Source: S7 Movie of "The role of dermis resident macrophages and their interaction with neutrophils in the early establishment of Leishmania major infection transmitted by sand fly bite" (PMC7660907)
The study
The authors let sand flies infected with red fluorescent L. major feed on mouse ears, then use flow cytometry and intravital microscopy to ask which phagocytes in the skin take up the parasites and how these cells interact.

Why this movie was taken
It is one of several close looks at neutrophils and dermis-resident macrophages (TRMs) at a bite site, here with neutrophils that do not carry parasites. It shows the ear dermis of a living, anaesthetised LysM-GFP mouse about 24 h after exposure to infected flies. Single panel: green, neutrophils (LysM-GFP); white/grey, dermal TRMs (injected fluorescent Manocept, which binds the mannose receptor); blue, blood vessels (injected anti-CD31). No parasite channel is labelled. Confocal z-stacks; the methods give a general interval of 45 s, but the interval of this file is not stated. The printed clock (h:min:s) runs from 0 to about 12 min 35 s in the last usable frame. No scale bar is seen in the two frames checked.

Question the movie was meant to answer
How do uninfected neutrophils and dermal TRMs behave towards each other in the skin a day after the bite?

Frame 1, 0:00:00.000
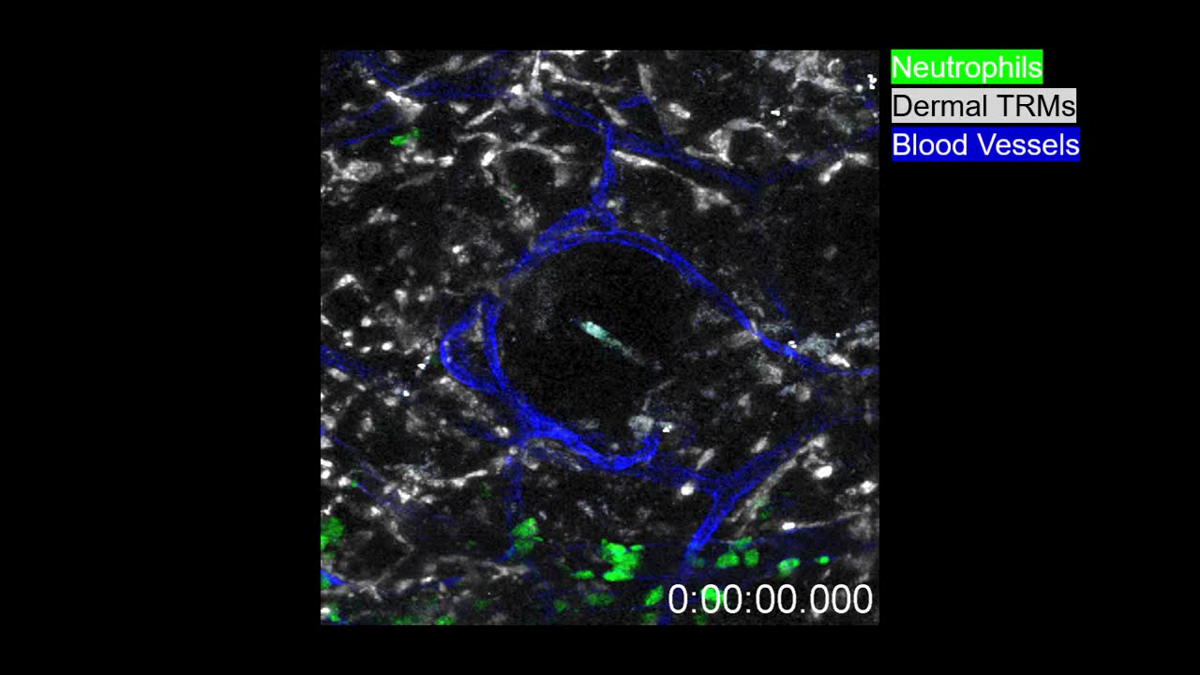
The dermis here holds two phagocyte populations that divide the work at a sand fly bite. Resident macrophages, labelled through their mannose receptor by Manocept, stay in place, sampling the matrix and clearing debris and dying cells. Neutrophils, reported by LysM-GFP, are short-lived recruits that leave the blood through the vessel wall and crawl toward damage or microbes. In other work, neutrophils flood bite sites within hours and take up many *L. major*, and macrophages can engulf spent neutrophils. The movie asks how neutrophils without parasites behave among these macrophages; with no parasite channel, their uninfected status rests on the authors' description.

At about 24 h, neutrophils remain in the skin but are unevenly spread: most lie in a band on one side of the field, as single rounded cells and a few tight clumps, with one isolated cell far away. This suggests a local attractant, possibly the bite wound, though it is not marked. The macrophages form a wide network, some stretched with processes along CD31-labelled vessels, others compact. Capillaries encircle a cell-poor space, probably a hair follicle; the rod inside, bright in several channels, is likely an autofluorescent hair rather than a neutrophil. One frame cannot distinguish crawling from arrested neutrophils, or lasting contact from mere overlap in depth.

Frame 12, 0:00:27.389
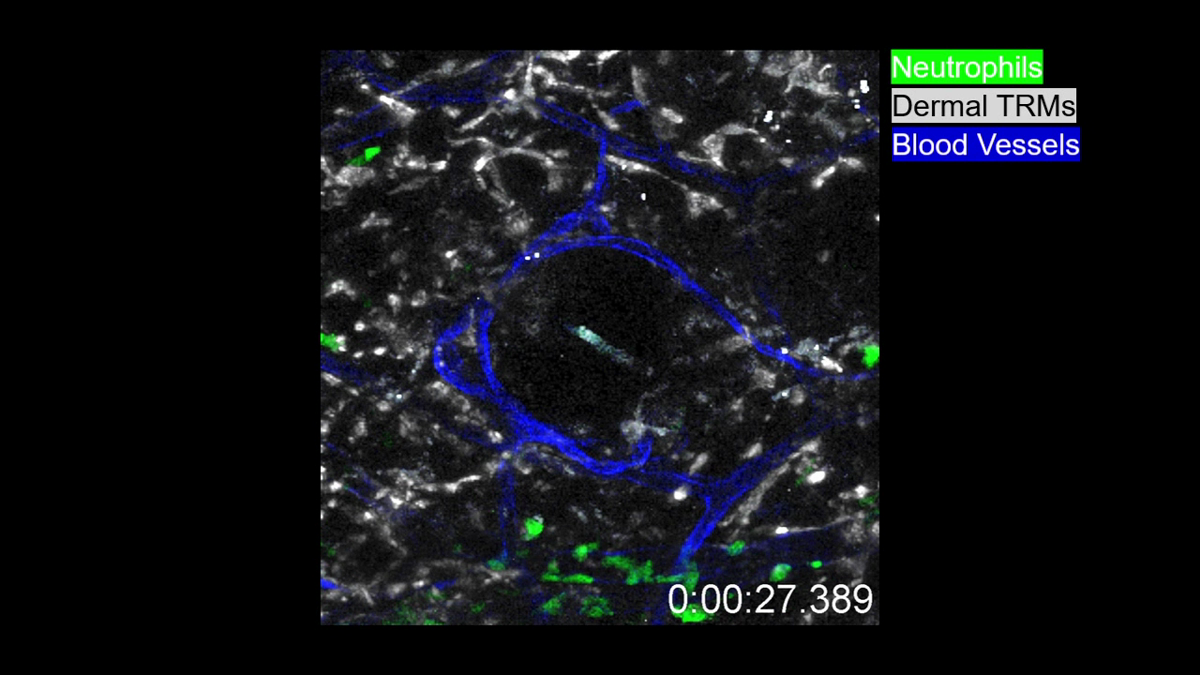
The neutrophils are crawling, while the resident macrophages hold their ground. The isolated neutrophil stretches, then shortens, ending about one body length farther out through the macrophage network. This is what amoeboid migration looks like: actin pushes the front and myosin contracts the rear. It keeps moving between macrophages, so any contact here is brief. Macrophage bodies and processes keep their places relative to the vessels while the whole tissue slides about a third of a cell length.

The clumps are not fixed aggregates either. Beside the small vessel below the follicle, a bright neutrophil separates from a dimmer one, elongates and comes up against a Manocept-bright fleck that was already there. It then rounds against the fleck and stays, so a local contact may already be holding it. The larger clump loosens into elongated cells. The group at the edge of the field disappears, by crawling out, changing depth or being carried out by the tissue slide. Neutrophils also appear at both side margins, one near a capillary; they probably crawled in, since no vessel-wall crossing is visible. These scattered paths show active searching, but no shared attractant yet.

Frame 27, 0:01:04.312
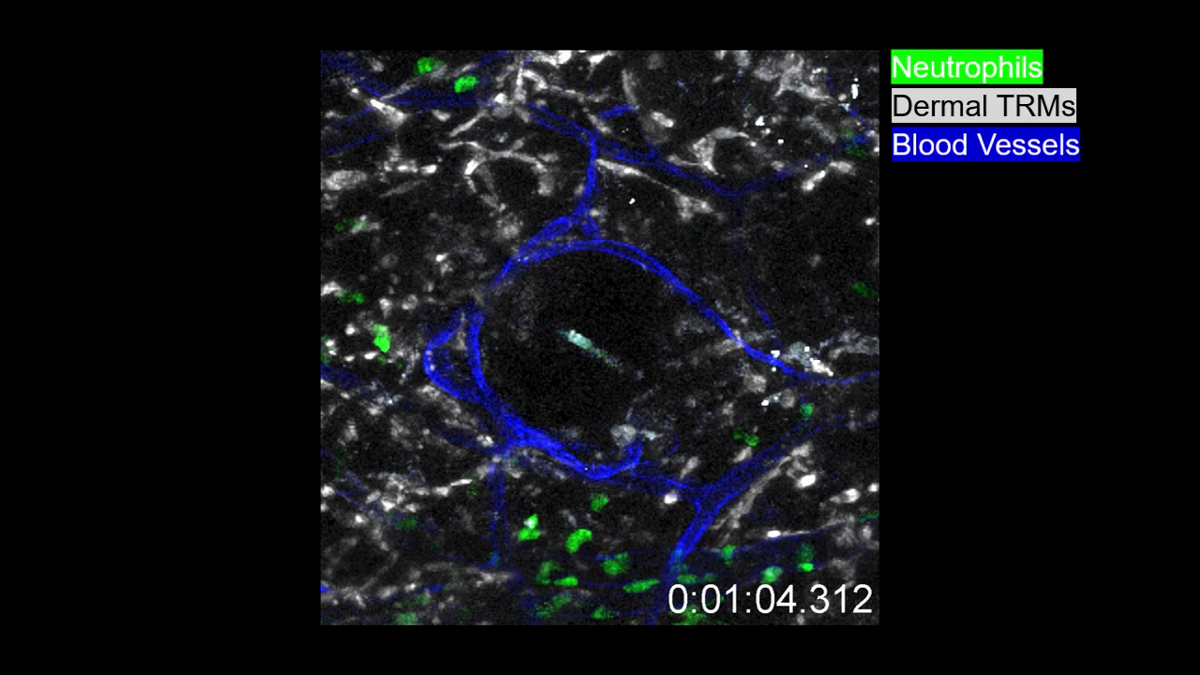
The neutrophils keep patrolling, and most follow their own course. The one at the margin is now clearly seen crawling in, which supports the earlier guess of entry by migration. It advances toward the capillary loop beside the follicle, then slows among compact macrophages and changes from a sideways to an upright shape, probably building a new actin-rich front. It may be touching or probing these macrophages, but overlap in depth could look the same. The previously isolated cell and the one near the opposite capillary leave view.

The large clump breaks up into separate rounded and crescent-shaped cells, some nearer the follicle, so its members were not firmly bound together. The neutrophil at the Manocept-bright fleck is the exception to all this movement: it changes outline repeatedly but does not leave the fleck. Two neutrophils appear near the upper vessel, without a visible wall crossing. The macrophages neither chase nor engulf any of them.

The entering cell's longest step is about one body length in nine seconds of printed clock, roughly 60 µm per minute if a neutrophil is about 10 µm across. That would be unusually fast in tissue, so absolute speed remains uncertain.

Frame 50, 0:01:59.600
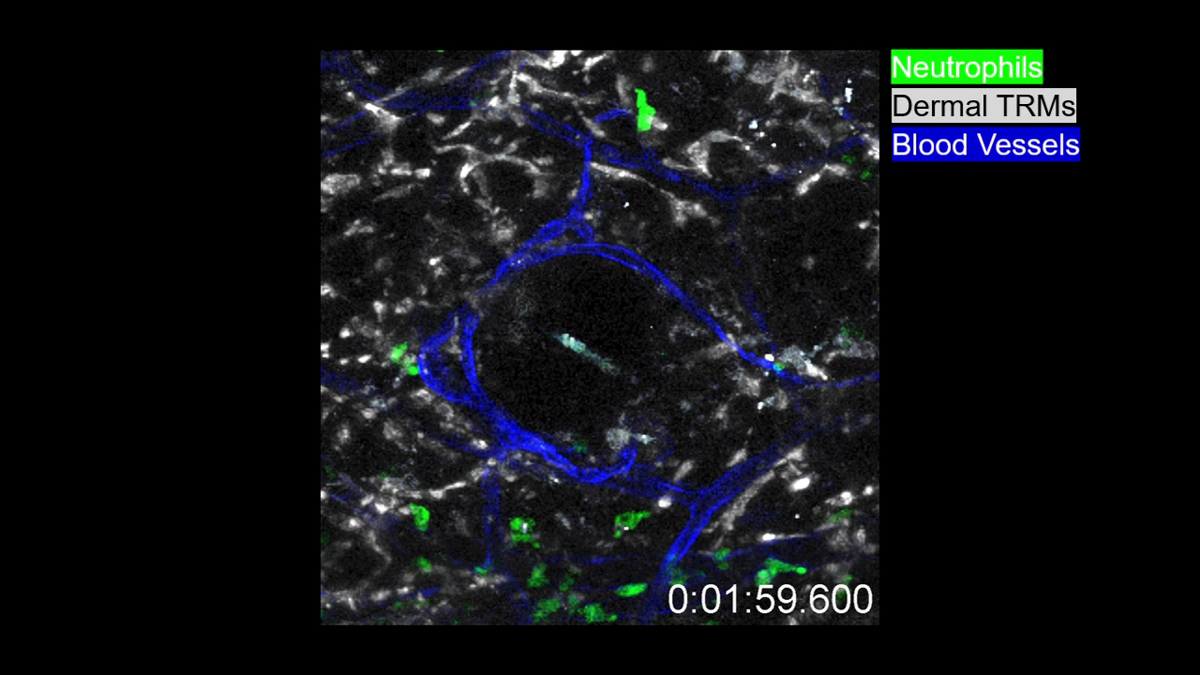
The neutrophils now show two behaviours, so patrolling is not the whole picture: at least one has arrested and set in place. The neutrophil beside the small vessel below the follicle wraps around the Manocept-bright fleck by about 1:13, and from about 1:23 its outline hardly changes. A living, crawling neutrophil keeps remodelling its edge, so this frozen shape suggests firm attachment or the start of decline. Its GFP has fallen by about a fifth since 1:23. It did not carry the fleck in, because the fleck was there before it arrived. A nearby neutrophil crawls away, staying active in the same tissue, so the arrest is probably a local response.

The neutrophil that had slowed among compact macrophages draws out a thin tail, retracts it, then moves on to the capillary loop. This fits rear contraction and a new leading edge, and means its stop was brief. Another appears in the upper dermis and stretches beside branched macrophages. A faint neutrophil crosses the follicle space toward the lower capillary, perhaps above or below the follicle. Across the follicle, another faint one comes up from the dermis onto the capillary.

The macrophages keep their shapes and positions, so the changes in contact come from neutrophil movement.

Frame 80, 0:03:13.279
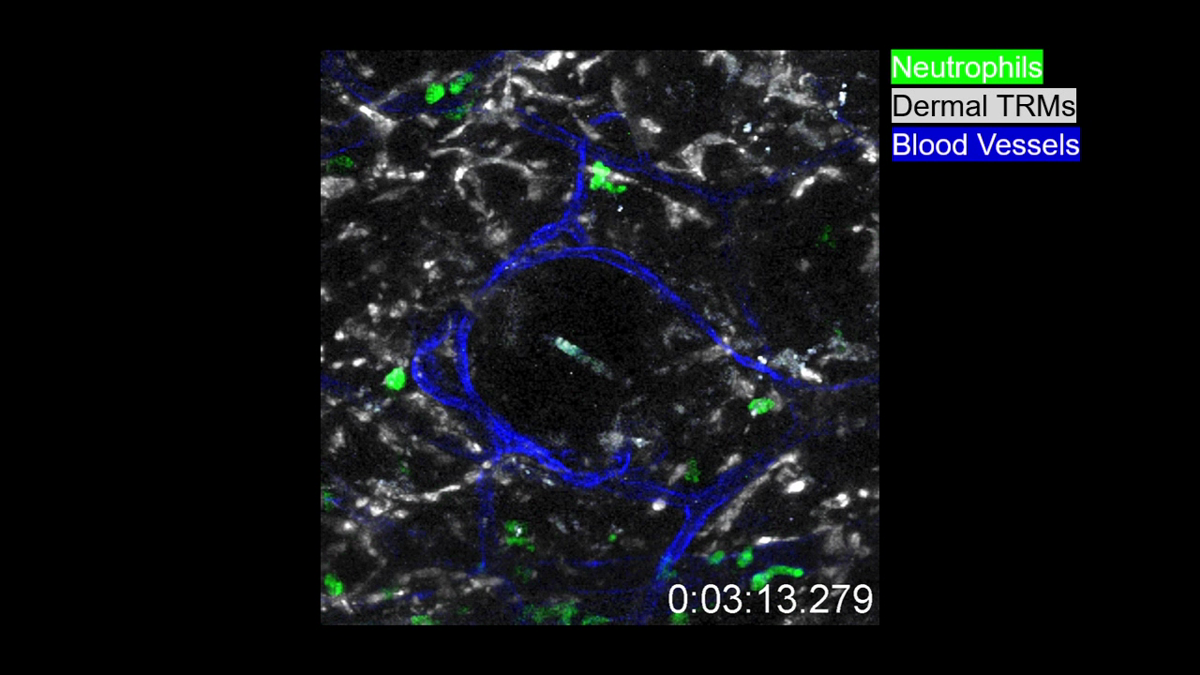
The neutrophils keep alternating between travel and arrest, and macrophage-rich places next to vessels are where several slow down. The upper neutrophil crawls past the vessel branch point, meets a stretched macrophage process and then slows beside it for the last half minute or so, still extending small lobes. Its front is therefore active while its net movement drops, probably through adhesion or a local cue; the macrophage does not reach for it.

The neutrophil at the capillary loop pulls in its extensions and stays compact for about a minute, so its renewed movement in the last note was short-lived. The one on the Manocept-bright fleck keeps the same lobed outline while its GFP falls to nearly half its peak. The fleck itself stays equally bright, so a shift in depth is unlikely, and decline of the cell becomes the better reading.

Across the follicle, the neutrophil that had come up from the dermis slides along the capillary, leaves it, and crawls about a body length to a pair of Manocept-bright grains, where it rounds up. Because it was already outside when it reached the vessel, this looks like perivascular crawling and not fresh exit from blood. Others enter along the upper vessel as the lower band thins, so the population is still turning over around stationary macrophages.

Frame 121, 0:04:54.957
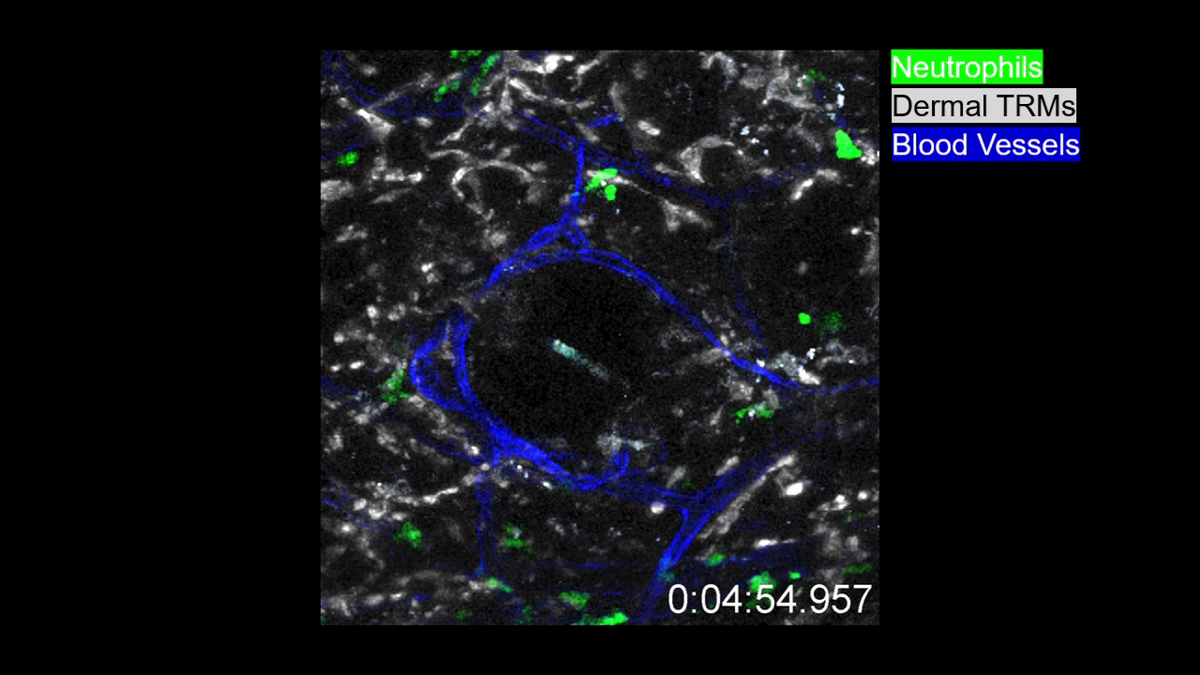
More neutrophils are now arresting, and they freeze in outline after they stop. The upper neutrophil stays beside its stretched macrophage process, separates into lobes around a Manocept-bright spot, and from about 3:41 barely changes shape. This contact is longer than a passing touch. It may be gripping or taking up macrophage material, although overlap in depth remains possible. The compact cell at the capillary loop turns ragged between 3:31 and 3:41 and then dims by about a third. The one across the follicle spreads raggedly over its grains and also holds one shape. Because nearby macrophages stay sharp, a general focus change is unlikely, and because the outlines are fixed, active spreading is too; decline or death of the cells fits best, though no death marker is present. In other work, about a fifth of uninfected neutrophils recovered from mouse ear 12 h after *L. major* injection already bound annexin V [PMC3280984].

Another neutrophil crawls toward the macrophage cluster by the capillary and rounds up. Between 3:59 and 4:08 it gives way to a faint, ragged patch, and its GFP halves within about twenty seconds. A small bright body appears beside the patch at 4:27. This resembles sudden rupture and fragmentation, but a second cell changing depth would look similar.

Recruitment or patrolling continues: a bright neutrophil enters the upper dermis and creeps along near macrophages, which remain in place.

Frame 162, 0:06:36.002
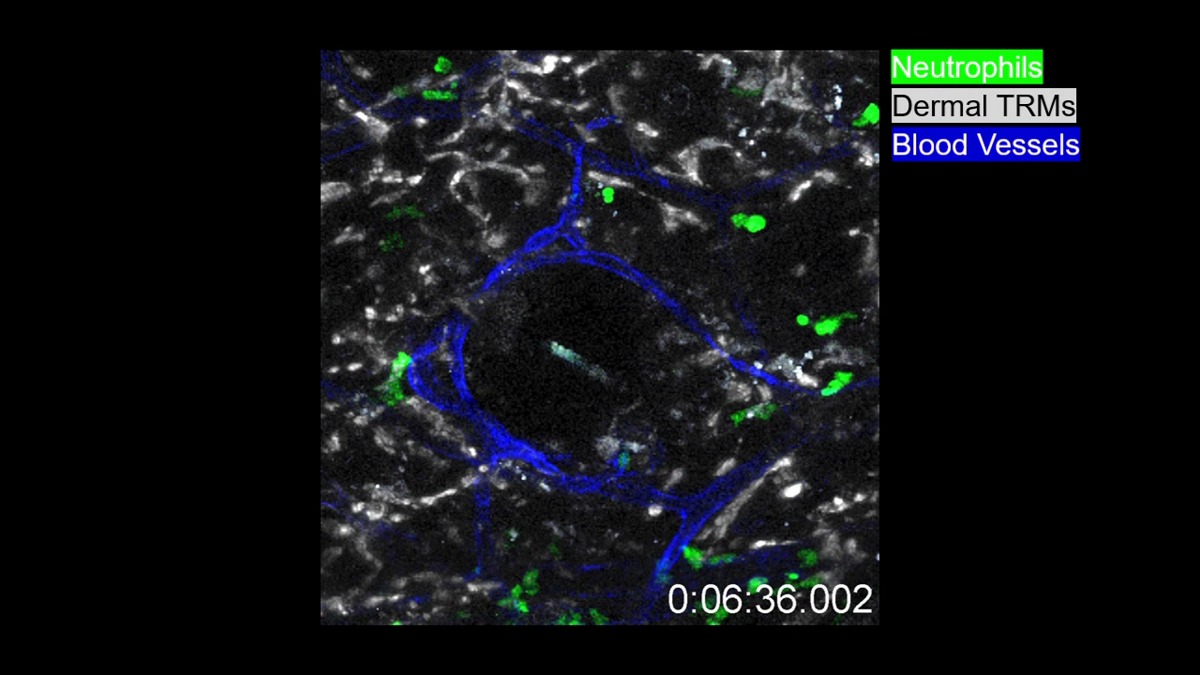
Newly arriving neutrophils now crawl to places where other neutrophils have arrested and become ragged. One enters from the margin, reaches the ragged cell at the capillary loop, and spreads against the vessel there. Across the follicle, two enter together: one stretches over the ragged patch beside the small bright body, while the other stops near the neighbouring capillary. In other work, stressed or dying neutrophils attract others through signals such as LTB4; that may be happening here, but so few cells could also meet by chance or share a vessel-side cue.

Not every remnant draws visitors. The neutrophil first arrested below the follicle fades away where it stood, falling below a tenth of its peak GFP by the end of the interval, with no newcomer settling on it. The Manocept-bright fleck it had wrapped remains, so that fleck was a lasting object in the tissue and was not carried off by the neutrophil.

The upper neutrophil's larger lobe fades within about 20 to 30 seconds, leaving a small, motionless rounded body by the macrophage process. Like the bright body across the follicle, which has not moved, this is probably a fragment, because the process beside it stays in focus.

Another neutrophil passes a curved macrophage and keeps crawling, so macrophage contact alone does not cause arrest. The macrophages stay in place and do not visibly extend toward these remnants.

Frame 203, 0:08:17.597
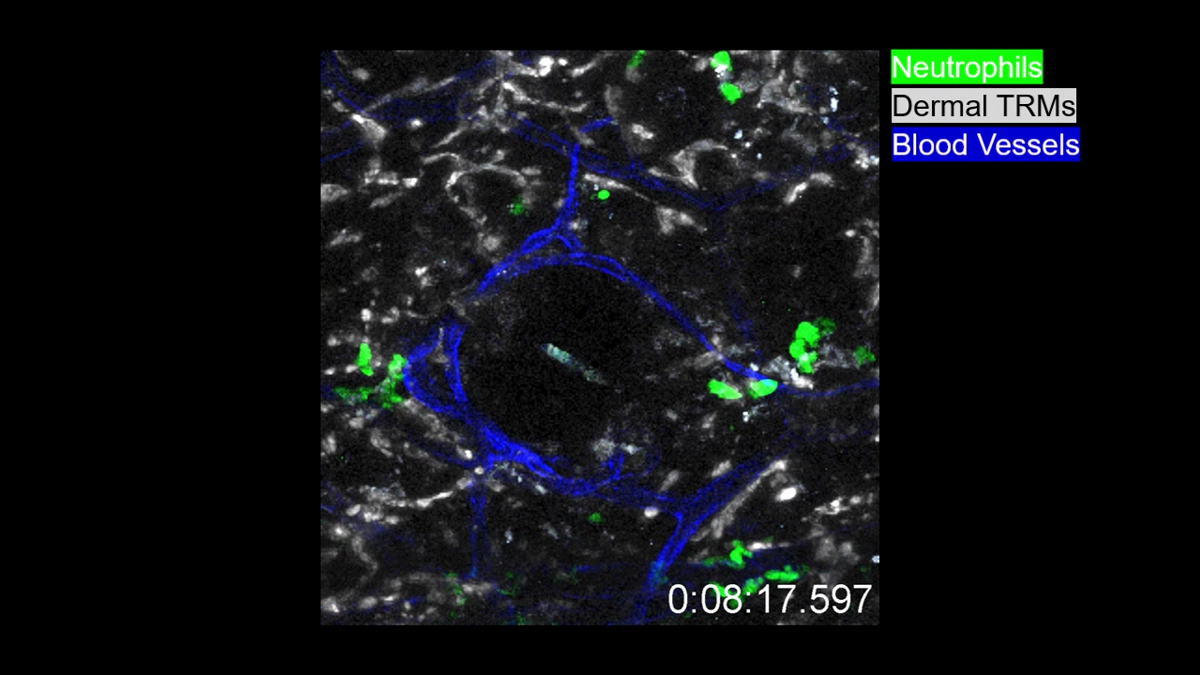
Neutrophils are now gathering at the ragged patch beside the small bright body, which strengthens the earlier idea of a local attractant. One crawls from the far margin, past a stretched macrophage, and reaches the patch in about a minute and a half; another arrives from the side. They end pressed together as a small cluster. This resembles the start of swarming, in which neutrophils relay signals such as LTB4, though none is measured here.

The newcomers also seem to remove what they find. The small bright body, unmoved for over three minutes, disappears as they arrive. The ragged neutrophil on the Manocept-bright grains, fixed for about four minutes, vanishes within about half a minute as another neutrophil crawls over it, leaving the grains and a few specks. Neutrophils do engulf dead neutrophils in inflamed lung [PMC1716176], and that is the likeliest reading, although displacement or hiding would look alike. The patch itself is still there.

The pull is neither universal nor lasting. The cell that had covered the patch moves on to the Manocept-bright macrophage cluster, then to the follicle side of the capillary, where the cell that crossed the grains joins it. Another crawls steadily away through the upper dermis.

More neutrophils also collect beside the ragged cell at the capillary loop. The rounded body by the upper macrophage process stays put and loses a lobe, fitting a fragment better than a crawling cell. The macrophages hold position and do not visibly shield or engulf these remnants.

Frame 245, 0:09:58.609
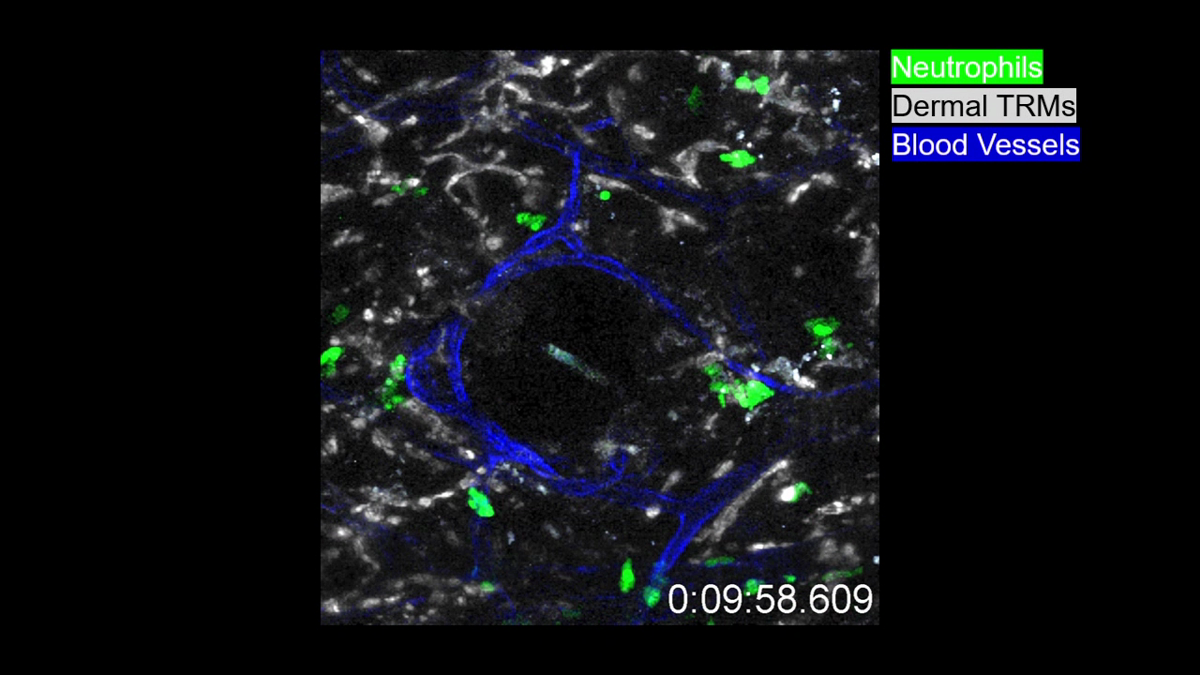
The early swarm proves short-lived, but it leaves a neutrophil behind. Within about half a minute the cluster at the patch across the follicle loosens. One neutrophil settles on the patch, and from about 9:13 it holds a fixed outline there, with a dimmer piece beside it. So a visitor to a remnant can itself arrest, which is how a remnant might sustain attraction.

Another neutrophil leaves for the Manocept-bright macrophages at the capillary, briefly stretches back, then slides along the vessel to the pair on its follicle side. That pair has merged over a rounded macrophage and turned ragged before the newcomer presses in, so a new remnant may now be the stronger attractant, perhaps through relayed LTB4, although a shared macrophage or vessel cue would fit too. The gathering at the capillary loop also thins, leaving mainly the ragged patch.

Not every suspected fragment holds passing cells. A neutrophil in the upper dermis crawls right beside the rounded body, leaves it intact, and continues to the far side of the vessel branch, probably passing above or below it. Another enters from the margin and has just reached a compact macrophage, too recently to call arrest. The macrophages stay stationary, so crawling neutrophils still make and break the contacts.

